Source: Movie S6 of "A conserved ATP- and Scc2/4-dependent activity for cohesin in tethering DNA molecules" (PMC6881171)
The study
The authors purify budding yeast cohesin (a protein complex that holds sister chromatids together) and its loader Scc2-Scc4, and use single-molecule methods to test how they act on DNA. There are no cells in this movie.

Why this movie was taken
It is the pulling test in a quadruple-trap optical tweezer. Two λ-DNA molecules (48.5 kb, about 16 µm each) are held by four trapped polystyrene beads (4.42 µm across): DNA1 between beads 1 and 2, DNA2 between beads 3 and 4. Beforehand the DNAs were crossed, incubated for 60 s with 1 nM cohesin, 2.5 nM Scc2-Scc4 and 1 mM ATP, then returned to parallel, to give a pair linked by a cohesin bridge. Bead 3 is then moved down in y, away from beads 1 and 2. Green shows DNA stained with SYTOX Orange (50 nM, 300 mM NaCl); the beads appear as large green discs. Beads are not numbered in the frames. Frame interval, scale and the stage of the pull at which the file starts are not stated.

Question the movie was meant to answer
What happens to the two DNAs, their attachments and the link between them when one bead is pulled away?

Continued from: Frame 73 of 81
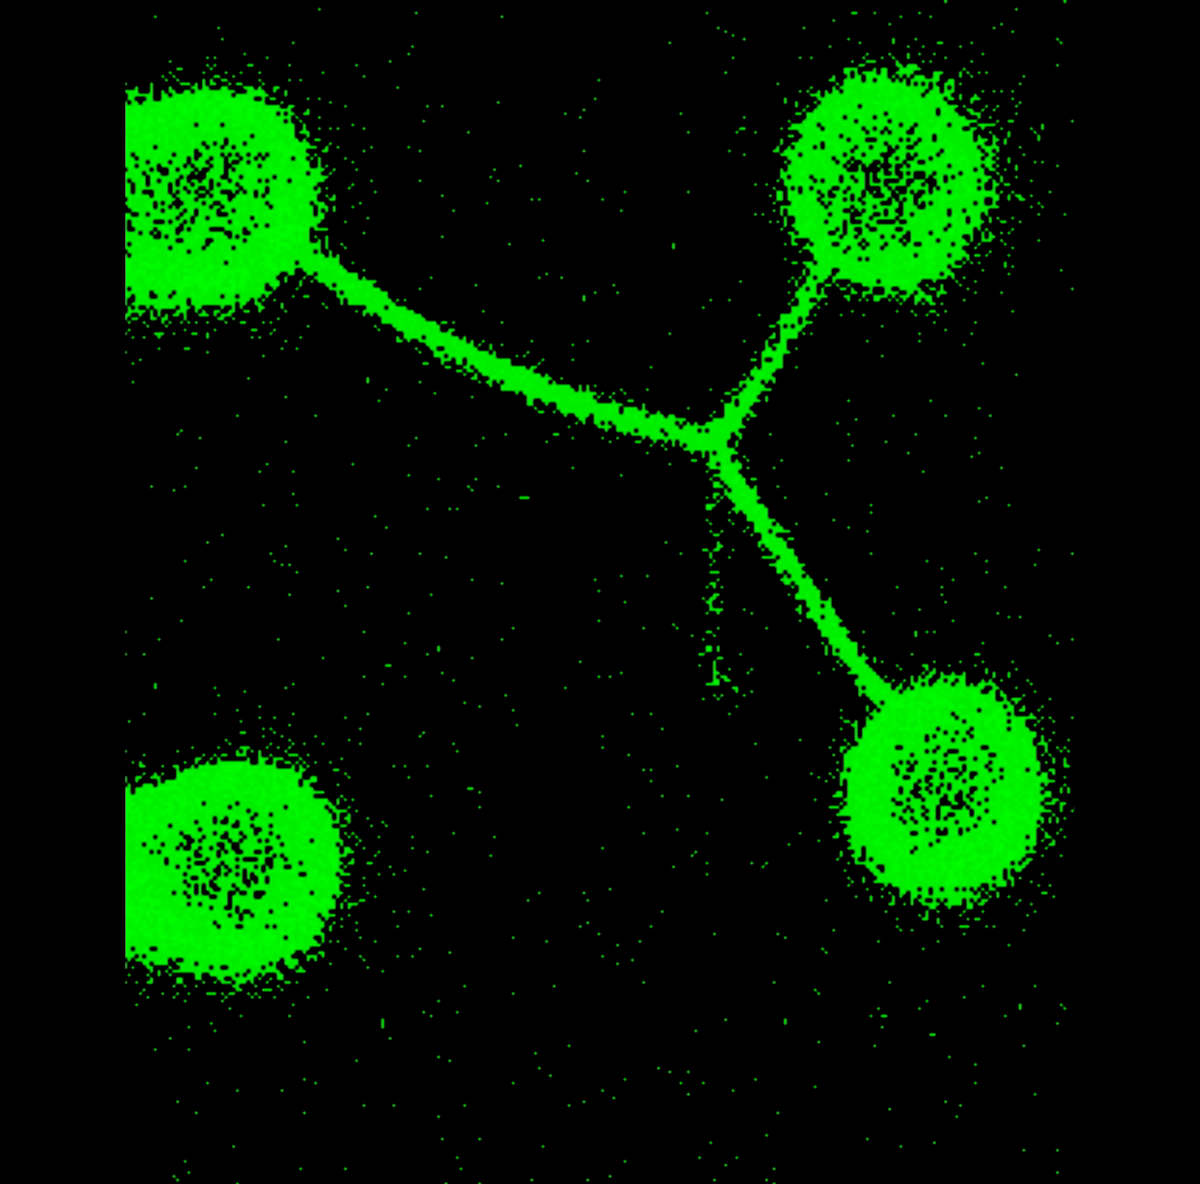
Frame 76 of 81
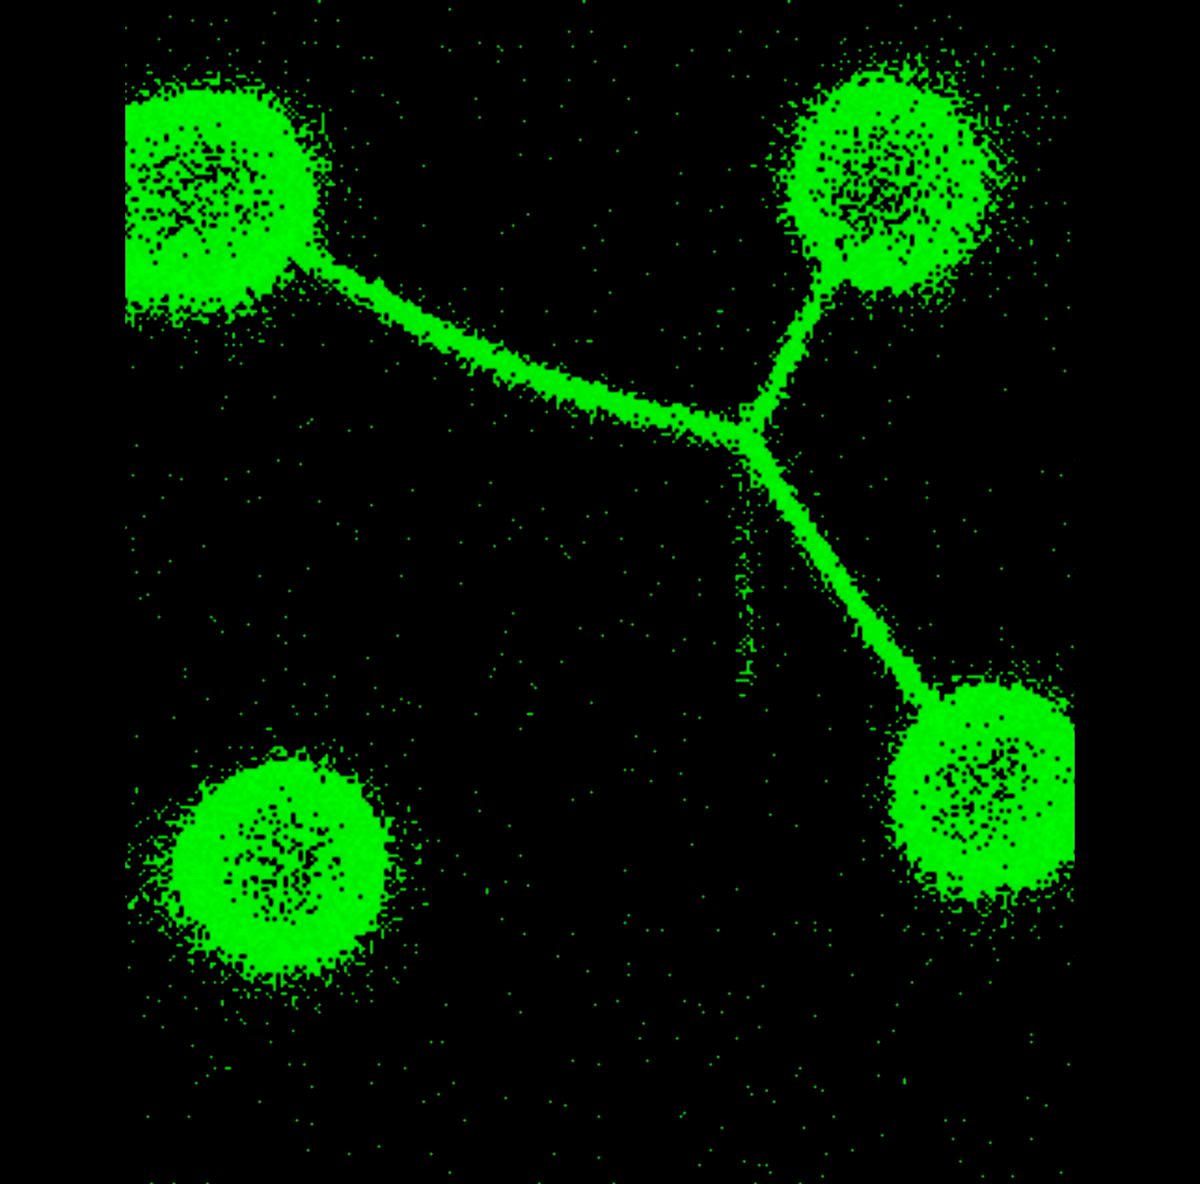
The link is still towed along DNA1 toward its right-hand bead, but more gently as the pull slows. DNA2's bead moves only about 1 µm farther right and the junction follows by roughly 0.7 µm. DNA1's left arm gains about 0.6 µm of span while its right arm loses about 0.4 µm, yet stays straight and bright. Their sum changes little, so DNA1 probably keeps passing through the link from the right arm into the left, with little new slack drawn out. The junction angles still suggest a harder pull from the left arm, as friction opposing this slide would produce.

DNA2's attached arm gains perhaps 0.2 µm and remains straight, whereas its free arm stays near 5 µm. DNA2 therefore still shows no clear slip, even with its other arm under tension. The lower left bead comes fully into view without DNA, confirming that this attachment is absent. The other three attachments hold. Sliding on DNA1 with a firm hold on DNA2 suits a cohesin bridge, but the unlabelled link could still be a mobile tangle.

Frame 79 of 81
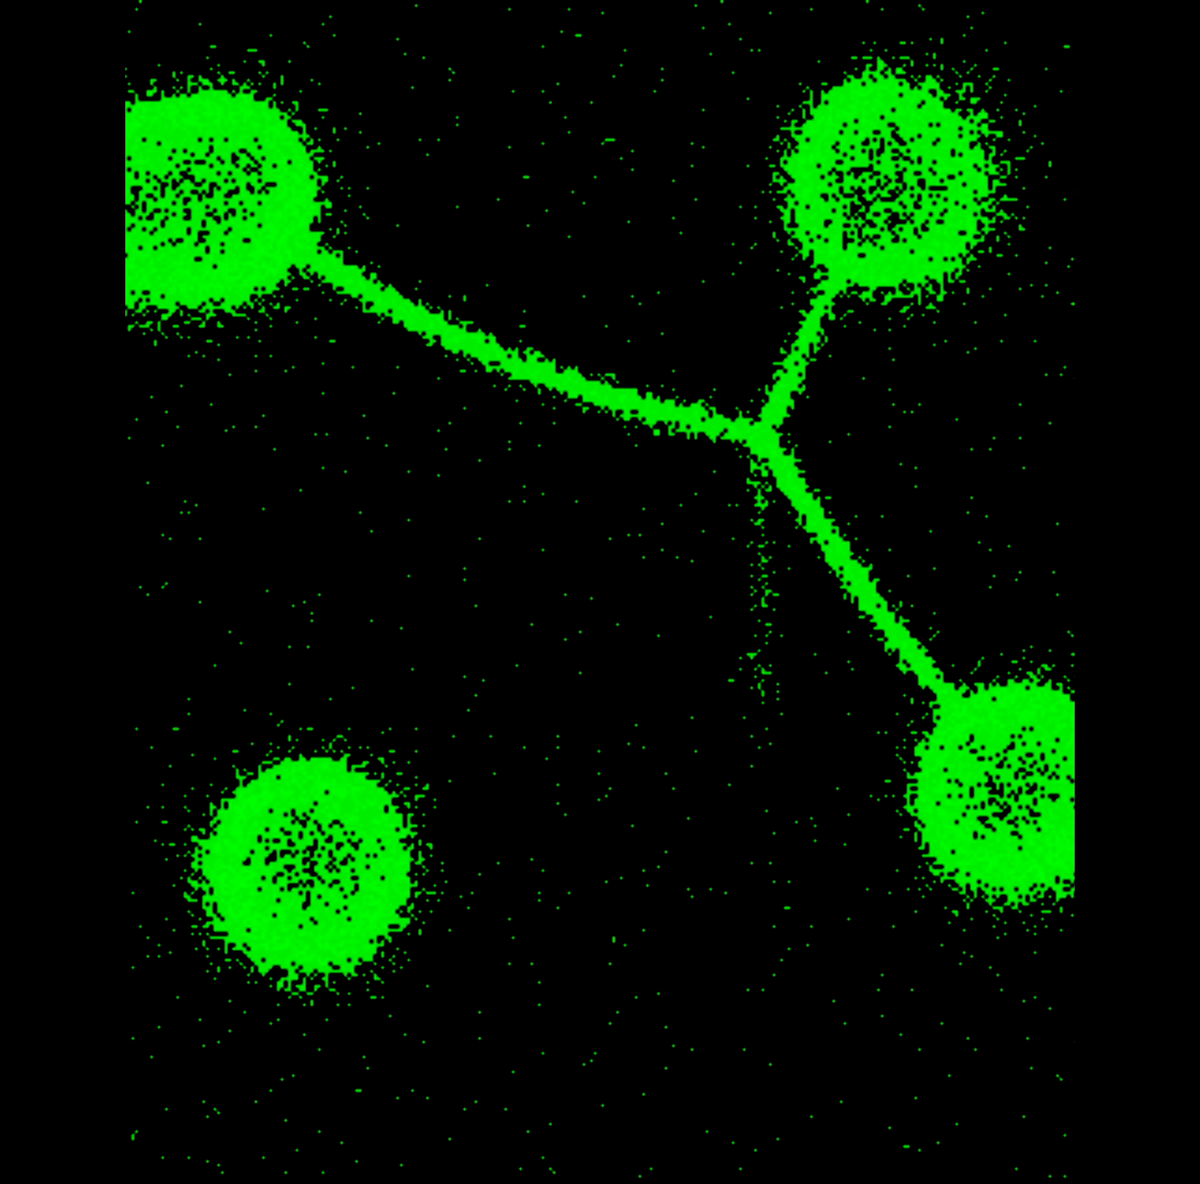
The link takes one more small step along DNA1 toward its right-hand bead, still holding both DNAs as the tow stays slow. DNA2's bead moves only about 0.5 µm farther right and the junction follows by roughly 0.3 µm. DNA1's left arm gains about as much span as its right arm loses, about 0.3 µm each, while both stay taut, which fits continued passage of DNA1 through the link. DNA2's attached arm keeps its span and its free arm stays near 5 µm, so the slip along DNA2 that I suspected early on has not recurred during the sideways tow.

DNA1 spans about 13 of its roughly 16 µm, which for a DNA polymer implies a force probably below 1 pN. The link and three bead attachments therefore survive a gentle pull, and their breaking strength is untested here. A sliding cohesin bridge fits best, but a mobile tangle is not excluded.

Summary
Cohesin is a ring-shaped ATPase complex thought to tether sister DNAs by encircling them. Here an unseen link joins DNA1, held by both upper beads, to DNA2, which is already free of the lower left bead in frame 1. No interval is given, so times are frame numbers; each scan is held for three frames.

From frames 1 to 25 the lower beads move away. The link transmits force: DNA1 is drawn down and DNA2's attached arm extends from about 4.2 to 6 µm. The free arm shortens by about 1.3 µm, partly while the bead is still (frames 13 to 19), and the two arms together change little. DNA2 therefore probably slips through the link at first.

From about frame 34 the lower beads are also moved sideways. By frame 46 the link has been towed past DNA1's middle toward its left bead, with left and right arms of about 4.5 and 8.5 µm. The tow continues to about frame 55 (arms about 3.5 and 10 µm) and has reversed by frame 61. The link reaches mid-span at frame 67 and lies near the right bead at frame 79, with arms of about 10 and 3.5 µm. DNA1 probably slides through the link, while DNA2's free arm stays near 5 to 5.5 µm. The link never opens.

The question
Partly answered. The DNAs stay joined and keep three bead attachments throughout; DNA2's lower left attachment is the one missing, from frame 1 onward. If the pull caused that loss, the link outlasted a DNA end attachment, but the loss itself was not filmed, and breakage near that end is not excluded. Frames 1 to 25 show the link bearing load as the beads separate. Frames 46, 67 and 79 show it moving both ways along DNA1 without releasing either DNA. The movie gives neither the link's breaking force nor its identity. DNA1's extension implies a force probably below 1 pN, whereas single cohesins holding two DNAs gave way near 20 pN in other work (PMC11377297). Cohesin is unlabelled, there is no no-cohesin control, and a mobile tangle could behave similarly.

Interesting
1. The link slides on DNA1, yet after an early slip it seems to grip DNA2, although DNA2's free end is restrained only by drag. In other work cohesin loaded on DNA slid off once the DNA was cut (PMC11377297), so a single simple ring might be expected to lose this end. Several complexes, unequal holds on the two DNAs, or a tangle might clamp DNA2. In companion Movie S4, with all four ends held, the junction shifts by about 5 µm along DNA1 and DNA2's arms also redistribute by about 2 µm, so the grip may not be general. The asymmetry here is fairly clear after about frame 28, its cause uncertain. Labelled cohesin, counted by photobleaching, and marks along DNA2 would test it.

2. Sliding follows the bead in both directions, and junction angles suggest friction opposing it: the right arm pulls harder during the leftward tow, the left arm during the rightward one. This favours a passive ring over a motor: moderately sure. Measuring force against towing speed, with ATP, without ATP and with an ATPase mutant, would test it. Cleaving cohesin with an engineered protease site should release a protein link but not a tangle.

3. DNA2's attached arm brightens as it is pulled and dims on relaxation. Reduced thermal wobble is likely, but tension also increases SYTOX Orange binding, shown at 6 to 60 pN (PMC4557362), well above the force here, and focus could contribute: low confidence. Stretching one DNA without cohesin at known forces, using end-labelled or covalently dyed DNA for comparison, would separate these.

